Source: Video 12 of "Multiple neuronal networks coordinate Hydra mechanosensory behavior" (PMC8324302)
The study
The authors hold Hydra vulgaris in microfluidic chambers, press on the body with a small air-driven valve, and image calcium in neurons or epitheliomuscular cells. They compare whole animals with animals that had body regions cut away, with and without stimulation.

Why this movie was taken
It is the no-stimulus recording of a "headless" animal (label: "Without Hypostome", "No Stim"). A cut below the hypostome removed about the upper third of the body, including the tentacles; animals were imaged 6-12 h later. Endodermal epitheliomuscular cells express the calcium indicator GCaMP7b (green, brighter when calcium rises). Wide-field fluorescence, 4x objective, chamber about 110 µm tall. Top: the animal, with a dashed blue square marking the whole-frame region measured. Bottom: mean calcium signal of that region (blue), drawn in full from the start; a grey vertical bar seems to mark the current time. Playback about 100x; no clock or scale bar. Which end is oral is not labelled.

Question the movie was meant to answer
What spontaneous calcium activity and body movement does a Hydra without its head show when it is not touched?

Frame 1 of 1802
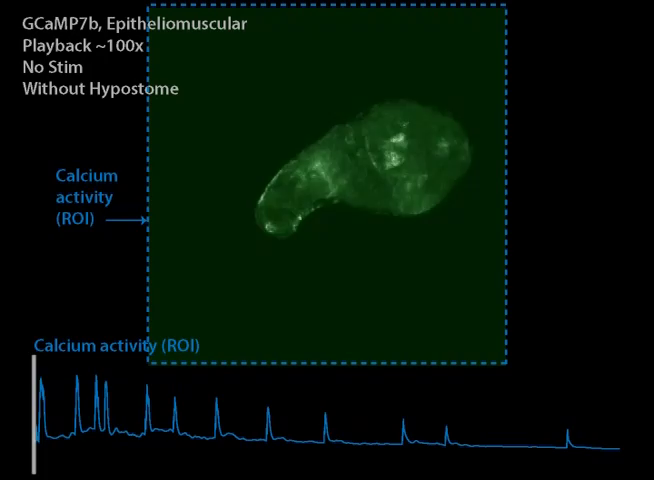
This Hydra is a tube of two epithelial layers around a gut, and its body-wall cells are also its muscles. From other work, ectodermal cells carry lengthwise contractile fibres and endodermal cells carry circular ones. A diffuse nerve net with rich clusters near the mouth and foot drives them, gap junctions help spread excitation, and both layers can show calcium rises during whole-body contraction. GCaMP7b here reports calcium in the endodermal cells. Removing the hypostome and tentacles takes away the oral nerve cluster, so the untouched animal tests whether the remaining body and foot can still start coordinated muscle activity, and how often.

Right now the body wall is mostly quiet: signal is dim across most cells, and the time bar stands before the first large peak of the trace. The body is a broad, rounded region joined to a narrower column, with no tentacles visible. The narrow end is probably the peduncle and foot, and the broad end the healing cut side, but this is a guess. A few bright patches in the broad region and along the narrow end's edge could be locally active cells, but uneven expression, folded tissue or gut contents would look the same in a single frame.

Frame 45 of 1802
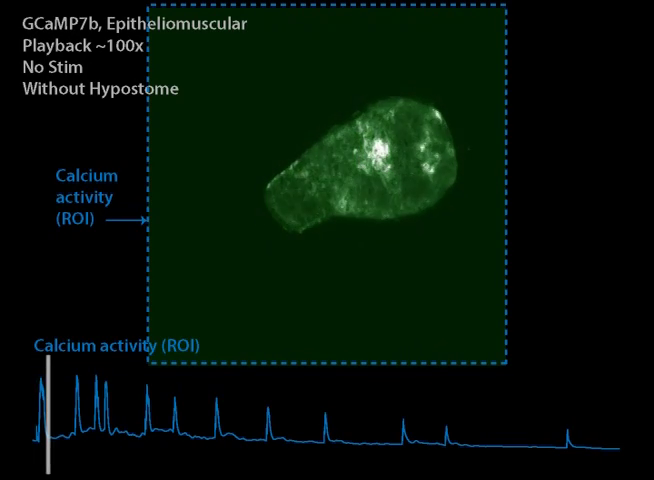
The headless Hydra fires a body-wide contraction without being touched, so its remaining tissue can still recruit the muscle sheet as a unit. The burst does not come at once: endodermal calcium first rises weakly through the whole body, most in the narrow column, drops back, and rises again before GCaMP7b saturates nearly everywhere. This looks like a first drive that failed to recruit the sheet, followed by one that succeeded. Calcium then falls almost to baseline. The body shortens by about 16% and the column thickens; it is still short after calcium drops, so relaxation lags the signal.

Endodermal fibres run circularly, so the shortening probably comes from the unlabelled ectoderm firing in parallel. Contraction-burst neurons, which other work places under a peduncle pacemaker [PMC3882753], probably trigger it, with gap junctions spreading excitation between cells. The weak rises are strongest in the narrow column, the far broad end stays mottled longest, and the narrow tip dims first. This fits activation starting at the narrow end, though tissue thickness could mimic part of it.

Before the burst, one patch in the broad region brightens and changes shape, favouring local calcium activity over fixed uneven expression, though shifting folds or gut contents remain possible.

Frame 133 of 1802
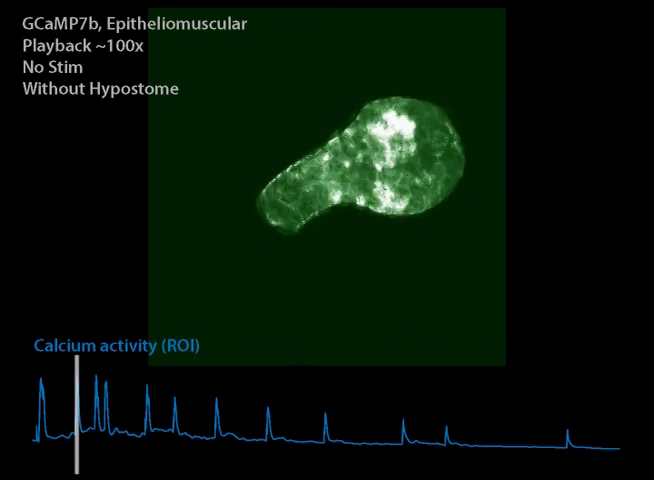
Between body-wide contractions, small groups of endodermal cells fire on their own, and then the sheet enters a second global event. Saturating GCaMP7b foci appear at the shoulder, mid-region and opposite margin of the broad part, fade, then flare again at nearly the same sites, while the column stays dim. This on-off recurrence strengthens the case for local calcium activity over fixed expression or gut contents. The three foci lie in a rough band across the body and flare together, so they may share a neural drive or gap-junction coupling.

The column slowly lengthens and narrows as the first contraction relaxes, and a waist deepens where it meets the broad region. Circular endodermal fibres near the foci could be squeezing there, though passive bending is possible.

Calcium is now raised throughout the column too, at the second trace peak, but less so at the far broad end. The body has not clearly shortened, so this is probably the start of the event.

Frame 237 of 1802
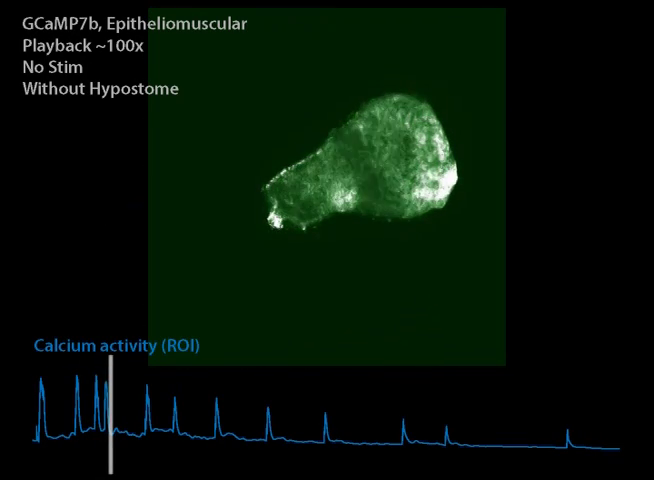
The headless Hydra contracts repeatedly with ever shorter pauses: the second calcium peak has passed, and the third and fourth follow at intervals that roughly halve. Each peak is probably a contraction burst, so the remaining nerve net can raise its firing rate without oral neurons or touch. The second burst shortens the body by roughly a tenth, supporting the earlier reading of that event's start. The third and fourth add only about 2% each, because they arrive before the muscle has relaxed.

At the third burst GCaMP7b rises first around the waist, shoulder and upper column, while the narrow tip and part of the broad region lag; the sheet then saturates from end to end, far broad end included. Recruitment that begins near the waist does not fit a simple start at the narrow tip.

Beforehand, the band of local foci kept firing. Afterwards that band goes dim, while the far broad end stays high, most of it saturated, right up to the fourth burst, and is still raised after it along with the lower waist. This shift rules against fixed expression; the earlier cells may be refractory, or a different group may now be driven.

A persistent bright knob forms at the indented narrow tip, perhaps pinched basal tissue or expelled material.

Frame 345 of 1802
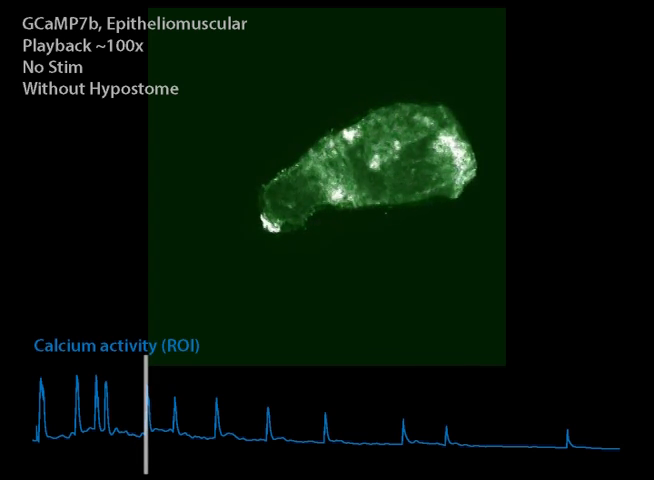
The headless Hydra pauses its global contractions and relaxes, while local endodermal activity continues. The fourth-to-fifth peak gap is longer than any before it, so the earlier speeding-up was a cluster of bursts that ended, not a steady trend.

GCaMP7b first flares across the far broad end and at paired sites on the waist, then activity shifts to the shoulder and middle, fades, and returns at the waist, middle and far end. Because cells active earlier fire again, temporary refractoriness or changing neural drive is more likely than lasting silencing. The paired waist foci, joined at times by a faint band, could be a ring of active circular fibres seen edge-on.

The body lengthens as its broad region slims. Ectodermal relaxation probably allows this, and circular endodermal contraction may help by squeezing the fluid-filled gut. The column is still dim, so the fifth global event has not yet spread. The tip knob flattens but stays bright throughout, unlike the cycling cells, so damaged or expelled material remains possible.

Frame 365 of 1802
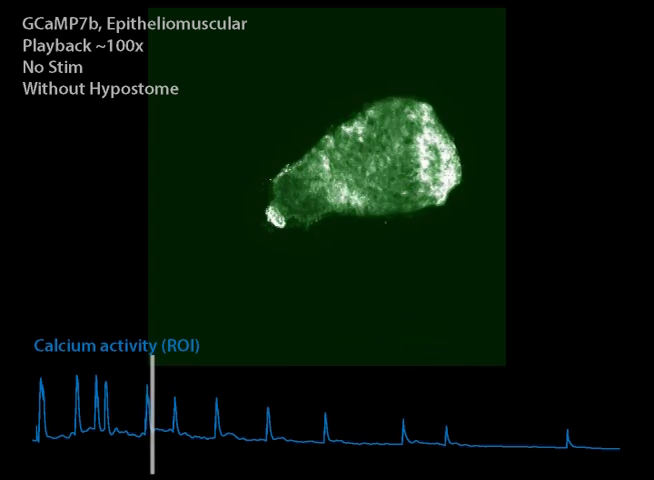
The headless Hydra fires its fifth body-wide burst, and the order of recruitment is clearer here. Calcium rises first in the waist, adjoining column and shoulder, while the narrow tip region and much of the broad part lag. The sheet then fills to near saturation, with the far broad end last and least complete. This weakens my earlier suggestion that activation starts at the narrow end: endodermal calcium leads near the waist, where local foci had just been active. Those cells may have been closer to threshold. A foot pacemaker remains possible, because neurons and ectoderm are unlabelled.

The body shortens and widens mainly as the broad end draws toward the narrow tip, which is probably anchored. Lengthwise ectodermal contraction probably overpowers the circular endoderm. Calcium then clears first from the column, and the far end, active beforehand, stays high longest, so local activity may outlast the burst. The tip knob stays bright as neighbouring column cells dim, again unlike cycling muscle.

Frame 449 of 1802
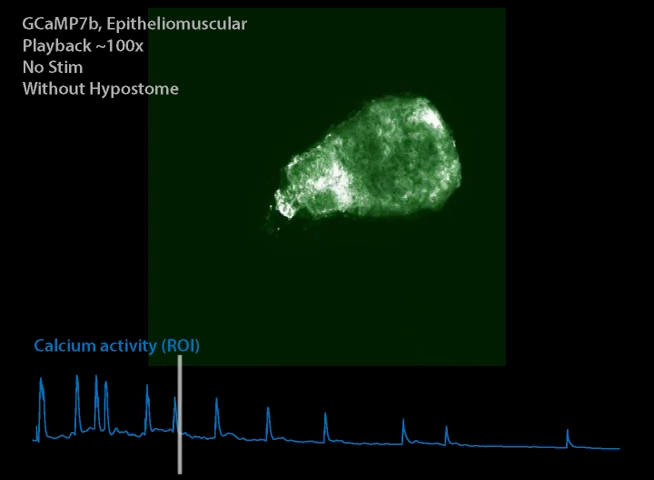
The headless Hydra moves from a local, ring-like contraction signal to its sixth global burst. Soon after the fifth burst, GCaMP7b saturates in a sharp band spanning the waist, then fades. This supports the earlier ring idea: endodermal cells sharing a circumference fire together, probably through gap junctions or a common nerve input, and could squeeze the gut as the body slightly relengthens. Other patches then grow at the shoulder and opposite margin, while one far-end corner stays bright throughout, so local groups keep different timing.

In the sixth burst, calcium is strongest at the waist and shoulder as the dim column joins in, again consistent with early recruitment near the waist. For the first time part of the far broad end is left out: apart from the corner that was already bright it hardly gains calcium, although earlier bursts filled it. Calcium then falls across most of the broad region but lingers at the waist and column, the reverse of last time, so clearance order is not fixed.

The narrow tip is now pulled toward the broad end, leaving specks behind. I therefore correct my anchoring idea: its hold is weak or has slipped, and the specks favour shed material.

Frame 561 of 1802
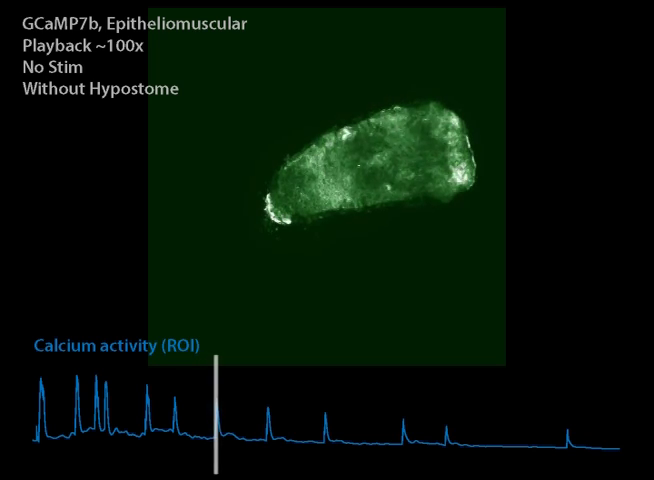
The headless Hydra recovers from its sixth burst with a second, local firing of the waist, then relaxes into a longer, slimmer tube. Burst calcium first clears from the waist centre and its margins dim; both margins then brighten again together, joined by a faint band. One margin fades soon after, the other holds longer, and only a faint, steady band remains. Because the cells dim before they relight, this is fresh activity of the ring and not slow clearance: cells sharing a circumference start together, as expected of a shared drive, but stop separately. A similar ring followed the fifth burst, so local firing may be a regular sequel to a burst. The faint remainder could be low sustained calcium, stronger expression or thicker tissue.

The body lengthens by about 14%, and much of this, with the smoothing of the waist, comes after the strong ring signal has gone, so relaxing ectoderm and redistributed gut fluid probably do more here than active squeezing. New foci at the shoulder margin and a far-end corner now brighten. The trace is at the foot of its seventh peak, but the column is still dim, so that burst has not visibly spread.

The tip knob opens into a crescent along the rounding end, so I now favour attached basal tissue or its mucus coat over shed material.

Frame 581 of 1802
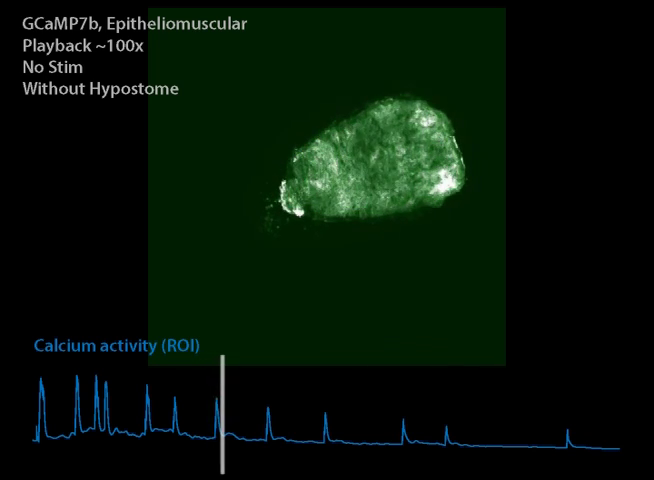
The headless Hydra fires its seventh body-wide burst and contracts. Calcium goes from near rest to saturation across the column, waist and middle faster than the frames resolve, then falls several times more slowly. Both ends draw inward and the body widens, so unlabelled ectoderm is probably firing in parallel again.

Before this burst the far-end corner was among the most active places, yet that end is again the least recruited, and the waist was only faintly lit. This weakens my idea that locally active cells sit closer to threshold and lead. Local firing and bursts may have separate neural drives; in intact Hydra, different nerve circuits are linked to different movements. Healing at the presumed cut end could also weaken its coupling.

Calcium clears patchily, but two far-end foci persist, so local activity again outlasts the burst. The narrow tip folds into a small lobe that stays mostly unsaturated, and the bright crescent moves with it, supporting attached basal tissue.

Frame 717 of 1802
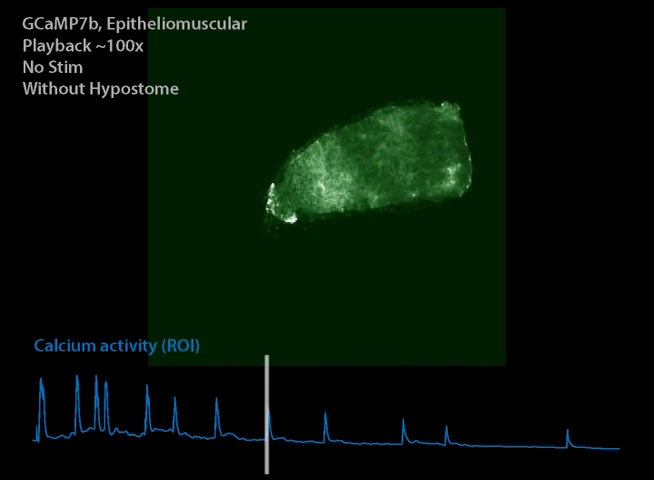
The headless Hydra goes through its longest pause so far between body-wide bursts, and local endodermal activity dies down within it. First the far-end foci spread into a broad flare across both corners, and one margin of the former waist brightens with them, matching the small hump that peaks about 40 frames after the seventh burst. A similar local hump followed the sixth burst. The far-end cells can clearly raise calcium strongly, so their weak share in bursts points to weaker burst drive or coupling there, not to unresponsive muscle.

The flare fades, leaving small foci. One group on the body margin brightens, grows and goes dark without recruiting its neighbours, so gap-junction coupling does not guarantee spread. The centre of the former waist stays moderately bright throughout, favouring thicker tissue, stronger expression or sustained calcium.

The body lengthens by about 14% and its folded tip reopens, probably as ectoderm relaxes. Small round blebs persist at one far corner, perhaps extruded cells at the healing edge. The trace is at the onset of its eighth peak, but that burst has not visibly spread. Waning drive probably lengthens the pauses; bleaching could contribute to the dimming.

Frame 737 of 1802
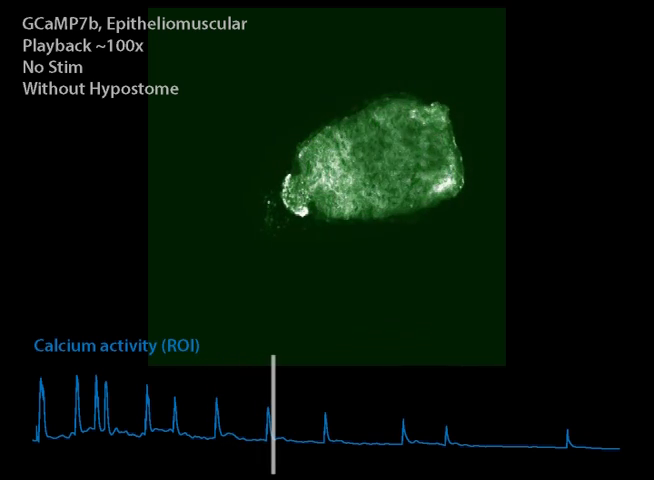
The headless Hydra fires its eighth body-wide burst and contracts again. Calcium saturates the narrow half first, reaches the middle next, and recruits the far broad end only in patches, so this burst revives the idea of drive starting near the presumed foot. But clearance runs the other way, with the middle emptying before the narrow half. One steep gradient of drive, strongest near the narrow end, would explain both orders without a travelling wave: strongly driven cells saturate sooner and stay saturated longer. The band near the former waist was already brighter at rest, which would exaggerate this.

The body shortens by about 13%, as much as in most bursts so far, and stays short as calcium falls, so ectoderm probably fires in parallel and relaxes slowly. Losing the far end from the endodermal burst therefore does not visibly weaken the contraction. The narrow tip folds into a lobe that again never saturates, and its retreat leaves specks behind, probably mucus or shed cells from a weak attachment. One far-end corner ends brighter than before, so local activity there again outlasts the burst.

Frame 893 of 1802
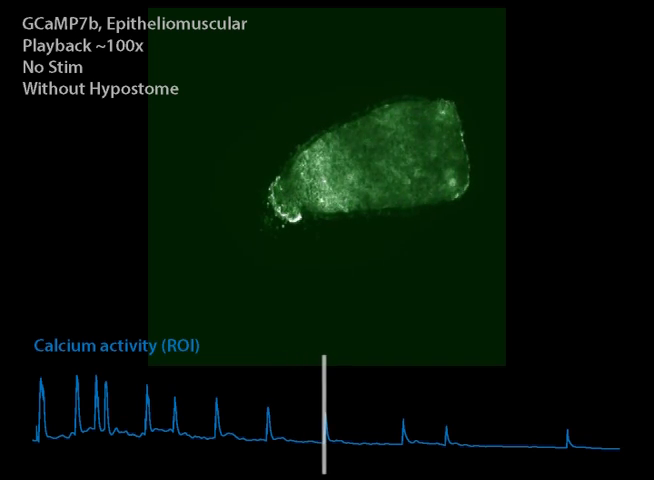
The headless Hydra recovers from its eighth burst, and local endodermal firing dwindles to brief, scattered events during a pause slightly longer than the last. Burst calcium first clears from the margins of the former waist. About 30-45 frames after the burst, GCaMP7b brightens again at those paired margins, faintly joined across the body, and at the far corners, raising the trace a little. This renewed firing is consistent with the earlier ring of circular fibres and repeats the local hump that followed the sixth and seventh bursts, so a burst may itself set up later local firing. Later, small foci appear in the middle and at a far corner, and one compact margin group flares and goes dark without recruiting neighbours. Such small groups probably produce too little force to reshape the body.

The body lengthens by roughly a tenth and its folded tip reopens into a crescent, probably as ectoderm relaxes. The narrow half stays moderately bright, with a fairly sharp border, while foci elsewhere come and go. This favours thicker tissue or stronger expression, so the steep drive gradient I proposed may be partly a fixed difference in brightness. The trace is at the foot of its ninth peak, but that burst has not visibly spread.

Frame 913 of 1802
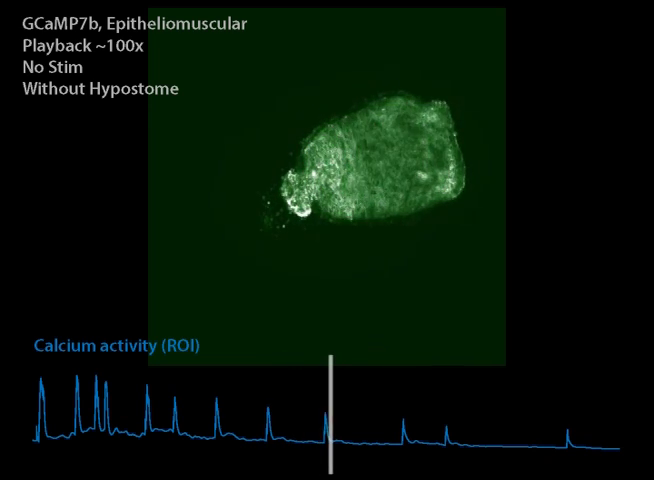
The headless Hydra fires its ninth body-wide burst, with nearly the same spatial pattern as the eighth. GCaMP7b saturates the narrow half and middle almost at once, creeps slightly toward the far broad end, then clears more slowly from the middle back toward the narrow half. The repeat favours a stable gradient of drive or coupling over a start site that changes each time. Resting brightness may exaggerate the narrow half's response, but the middle and far end were similarly dim beforehand, yet only the middle saturates. Weak recruitment at the presumed cut end is therefore probably real.

The body shortens by roughly a tenth and widens, staying short as calcium falls, again fitting parallel ectodermal contraction. As the narrow half clears, fine stripes appear across the body, either circular endodermal fibres or wrinkles in shortened tissue. The tip folds into a sharply bounded, unsaturated lobe, perhaps tissue poorly coupled to the column. One far-end corner ends brighter, so local activity outlasts this burst too.

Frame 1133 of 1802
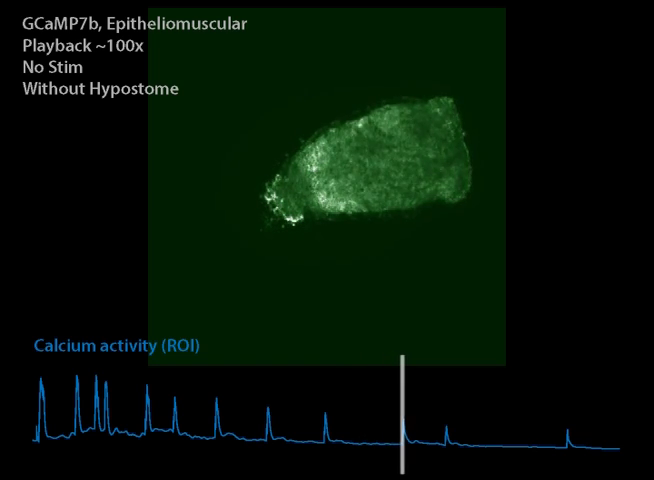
The headless Hydra rests through its longest gap yet between body-wide bursts, and its endodermal cells fire only in brief, isolated groups. Soon after the ninth burst, one compact group near the far broad end saturates GCaMP7b and then goes dark without recruiting its neighbours; later a far corner flares briefly. Cells near the presumed cut end can therefore still reach high calcium, so their weak part in bursts again points to poor drive or coupling. Bleaching can lower the peaks but cannot lengthen the gaps, so burst initiation is probably slowing.

The body lengthens by roughly 15%, mostly early in the pause, probably as ectoderm relaxes. The folded tip lobe first shows bright streaks, then opens into dim tissue joining the column to the bright crescent. The streaks could be stacked folds or local calcium, so I no longer hold that this lobe never brightens. The trace is at its tenth peak, but that burst has not visibly spread.

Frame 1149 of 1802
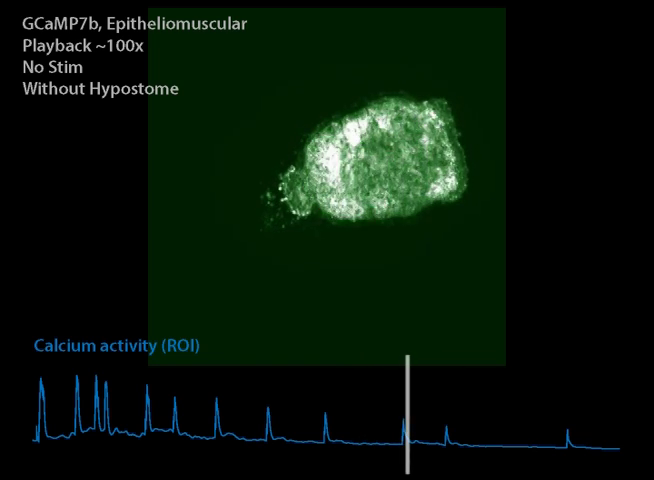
The headless Hydra fires its tenth body-wide burst, so slower initiation has not stopped the remaining tissue from recruiting most of the sheet. GCaMP7b saturates the narrow half and middle first, ending at a ragged front short of the far broad end. Calcium then appears there in patches, and a far corner keeps brightening while the middle is already clearing.

A single fixed gradient of drive does not predict that delay, so I correct my no-wave explanation: strong drive probably reaches most of the body at once, then activity creeps into the far end, perhaps through gap junctions. Separate local firing there is also possible. The narrow half clears after the middle, as in the last two bursts.

The body shortens by roughly a tenth and stays short as calcium falls, again fitting slow ectodermal relaxation. The tip lobe stays dim beside saturated column cells, supporting poor coupling, although weak GCaMP7b expression there would look the same.

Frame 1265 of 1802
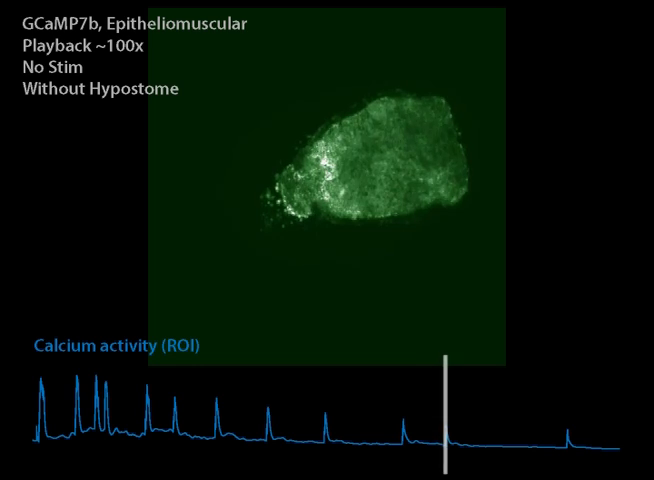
The headless Hydra recovers from its tenth burst, fires a set of local groups together, and reaches the foot of the eleventh trace peak after only about half the previous pause. This corrects my simple slowing account: burst timing is irregular, although the later pauses are still mostly longer than the early ones. The eleventh burst has not visibly spread, since most of the sheet is still dim.

The main local event comes about 40 frames after the tenth burst. Once burst calcium has cleared, patches on opposite margins and foci between them, toward the far end, flare almost together, then go dark while the narrow part of the middle stays quiet. The trace rises a little with them. This repeats the delayed hump seen after several earlier bursts, and its near-simultaneous margins suggest a shared drive or a ring of circular fibres seen edge-on. The endodermal nerve net, which fires independently of the ectodermal contraction circuit in other work [PMC10942621], is one possible source.

One compact spot in the middle then flares, goes dark and flares again without recruiting neighbours, as a poorly coupled cell or tiny group would. The column tapers again and the lobe reopens with little gain in overall length. A patch in the narrow column brightens gradually and persists; it could be sustained calcium or folded tissue.

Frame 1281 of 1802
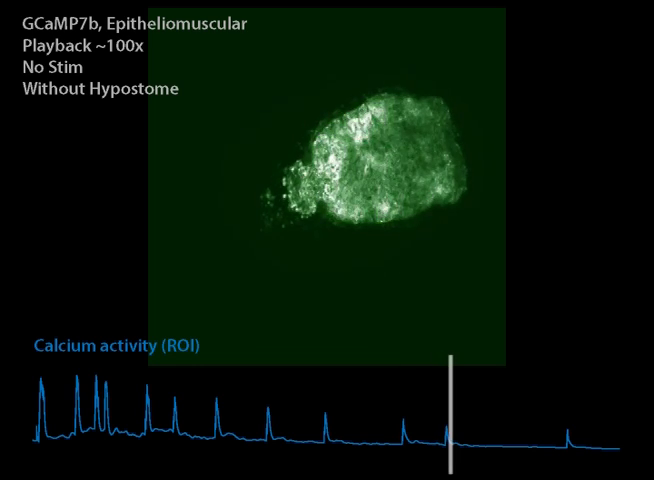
The headless Hydra fires its eleventh burst, but this one stops partway along the body. GCaMP7b saturates the narrow half and, almost together, a ragged band across the middle. The gap between them then fills, so separate patches are recruited and join rather than one smooth wave travelling from the narrow end.

Activity ends at a fairly straight border across the body, with only a slight rise beyond it. The far broad end lacks the patches of the tenth burst, and its corner brightens only moderately, though that rise again outlasts the saturated phase. Spread into this end has weakened over the last several bursts. The short preceding pause may have left those cells less excitable, or drive may be weakening. Smaller recruitment may help lower this trace peak, alongside any bleaching.

Calcium clears from the middle first and lingers in the narrow half and at paired body margins, again resembling circular fibres seen edge-on. The column rounds up and shortens by only about 5%, probably because it had barely relengthened since the last contraction. It pinches off the tip lobe, which again never saturates.

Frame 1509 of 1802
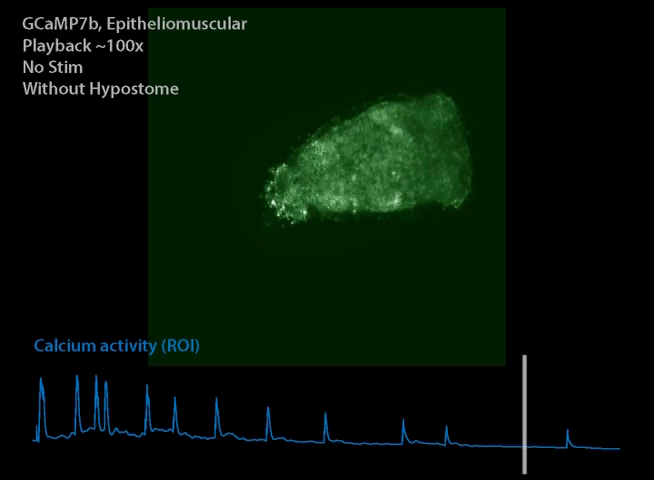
The headless Hydra relaxes into a pause already about as long as its longest so far, and the trace places the next burst still ahead, so burst initiation remains irregular but sparse. Its body lengthens by roughly 14%, mostly in the first half of the interval, as the pinched tip lobe reopens and the column tapers, probably through slow ectodermal relaxation.

Burst calcium clears early, but about 25 frames after the burst both body margins beyond the narrow half flare again together, one far more strongly, and make a small hump in the trace. Paired margins did the same after the tenth burst, which favours a shared drive or a common ring. The narrow half later dims to nearly match the middle. Much of its earlier excess therefore probably came from lingering calcium or thickened, shortened tissue, which weakens my fixed-expression explanation.

After that, only small groups fire: one on a margin, one near a far corner, then, after a quiet spell, a compact middle spot that saturates GCaMP7b while patches at both margins brighten. The spot soon shrinks to a dim point, leaving its neighbours largely unrecruited, and the whole-body trace barely moves. Shared weak drive could link these sites too, but a chance overlap is possible.

